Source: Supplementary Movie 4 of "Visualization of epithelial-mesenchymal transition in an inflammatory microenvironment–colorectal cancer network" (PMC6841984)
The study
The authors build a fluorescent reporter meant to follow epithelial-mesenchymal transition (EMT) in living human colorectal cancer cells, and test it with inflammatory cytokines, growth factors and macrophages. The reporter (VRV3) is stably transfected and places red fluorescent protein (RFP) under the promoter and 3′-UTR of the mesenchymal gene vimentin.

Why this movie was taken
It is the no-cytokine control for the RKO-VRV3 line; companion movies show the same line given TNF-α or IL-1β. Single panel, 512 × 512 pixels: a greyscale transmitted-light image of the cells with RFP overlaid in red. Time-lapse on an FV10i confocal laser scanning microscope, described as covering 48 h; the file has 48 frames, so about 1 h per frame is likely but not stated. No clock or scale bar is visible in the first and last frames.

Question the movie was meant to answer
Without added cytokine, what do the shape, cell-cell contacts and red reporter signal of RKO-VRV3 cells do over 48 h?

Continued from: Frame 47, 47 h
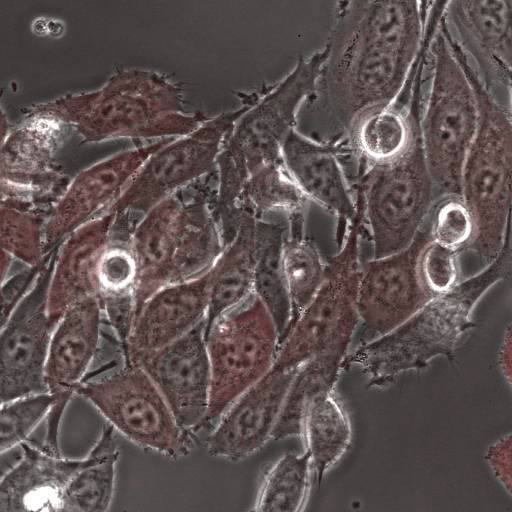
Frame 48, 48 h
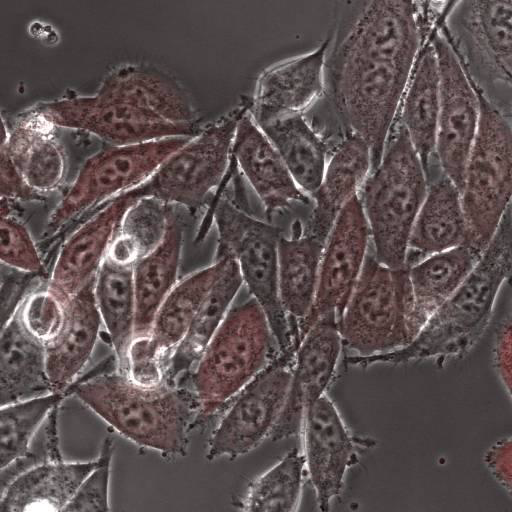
The RKO cells end the movie still dividing and re-forming contacts. The two touching spheres in the merged sheet flatten into small, nucleated neighbours, which supports their being new sisters. The sphere in the narrow dim strip is replaced by a flat, dim cell and a rounded one carrying a bright bleb, probably daughters separated along the strip. The fourth sphere is gone and an extra narrow cell lies nearby, so it probably respread or divided.

Meanwhile a dim neighbour of the strongly labelled lower cell vanishes beside a new pinched pair, perhaps its cytokinesis, and a gap opens there. Another cell rounds at the far edge.

In the upper cluster the granular mound resolves into a rounded cell with a probable nucleus, with the old bright remains at its edge. This makes a fresh death less likely and fits a living cell that carries, or lies against, the debris of the cell lost at 21 h.

RFP remains strong in some cells and weak in adjoining ones. Without cytokine, shape and contacts fluctuate with division and crawling, with no coordinated reporter induction or scattering; slow drift in RFP remains possible.

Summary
RKO cells adhere loosely to one another (weak E-cadherin, PMC5370031), and crawling, cell-cycle rounding and respreading continually break and rebuild their contacts. The RFP reports regulation through vimentin's promoter and 3′-UTR, not vimentin filaments.

From about seven sparse cells at 0 h, the first divisions followed spreading at 4-6 h. Between 9 and 16 h, neighbours swapped places and changed between compact, spindle and star shapes. One undivided cell kept strong RFP and roughly doubled its total by 19-20 h, while the weakly labelled cells lost about 40% of their average signal as they grew, divided and spread. The bright cell probably died between 20 and 21 h, amid a burst of division at about 17-23 h, and its neighbours closed around the remains; a second cell probably died at the field's edge at 20 h. By 28 h the main and lower groups had joined into one curved sheet. A second wave of division from about 31 h reopened it, and contacts recovered as daughters flattened. Rounding and respreading continued, and the main and distant groups merged by 46 h. Roughly 45 cells were in view at 48 h, some of them immigrants.

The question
Without cytokine, shape and contacts fluctuate reversibly, and the population becomes denser and more connected rather than scattering. Spindle and star shapes at 16 h, and elongated cells at 30 and 48 h, show that a mesenchymal-looking outline arises without cytokine. The 30, 39 and 48 h frames show contacts forming despite repeated gaps.

RFP is uneven from 0 h and tracks neither shape nor contact, and no dim cell switches on strongly. After 21 h the average signal stays nearly flat while cell-covered area more than doubles, so continuing synthesis probably keeps pace with growth. Small rises do occur, in a labelled cell beside the dead cell's remains and in the distant group after 30 h, the latter partly through labelled cells joining it. In the companion movies of this line, strong signal covers about three quarters of the cell area at 48 h with TNF-α or IL-1β; here it covers about a tenth at 0 h, all in one cell, and almost none after that cell's loss. The contrast supports a cytokine effect, but each condition is one field, starting levels differ, display scaling is unknown, and endogenous vimentin is not measured.

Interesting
First, reporter level appears to persist largely through division: dim daughters stay dim and labelled ones stay labelled, with slow drift. This could reflect inherited promoter state, reporter copy number or stable RFP. I am moderately confident of the persistence, not its cause. Lineage tracking with a destabilised reporter, copy-number measurement and vimentin staining would help.

Second, many spindle shapes follow division along retraction fibres, and mitotic rounding coincides with temporary contact loss. Cell-cycle phase could therefore mimic partial EMT. I am fairly confident of the association. A cell-cycle reporter, E-cadherin imaging and reversible mitotic arrest would test it.

Third, the brightest cell loses its RFP abruptly at 21 h, suggesting membrane rupture, whereas the dying edge cell keeps its modest RFP for many hours. The first cell's remains travel with the cluster until about 45 h, and the second's come to lie within the outlines of living cells by 42 h. Death is likely in both; uptake of the debris is plausible, since other epithelia clear dead neighbours (PMC10837083), but overlap could look the same. Whether high reporter expression is harmful cannot be judged from one cell. Membrane-integrity dye, caspase imaging, three-dimensional views and survival curves by RFP level would separate these possibilities.

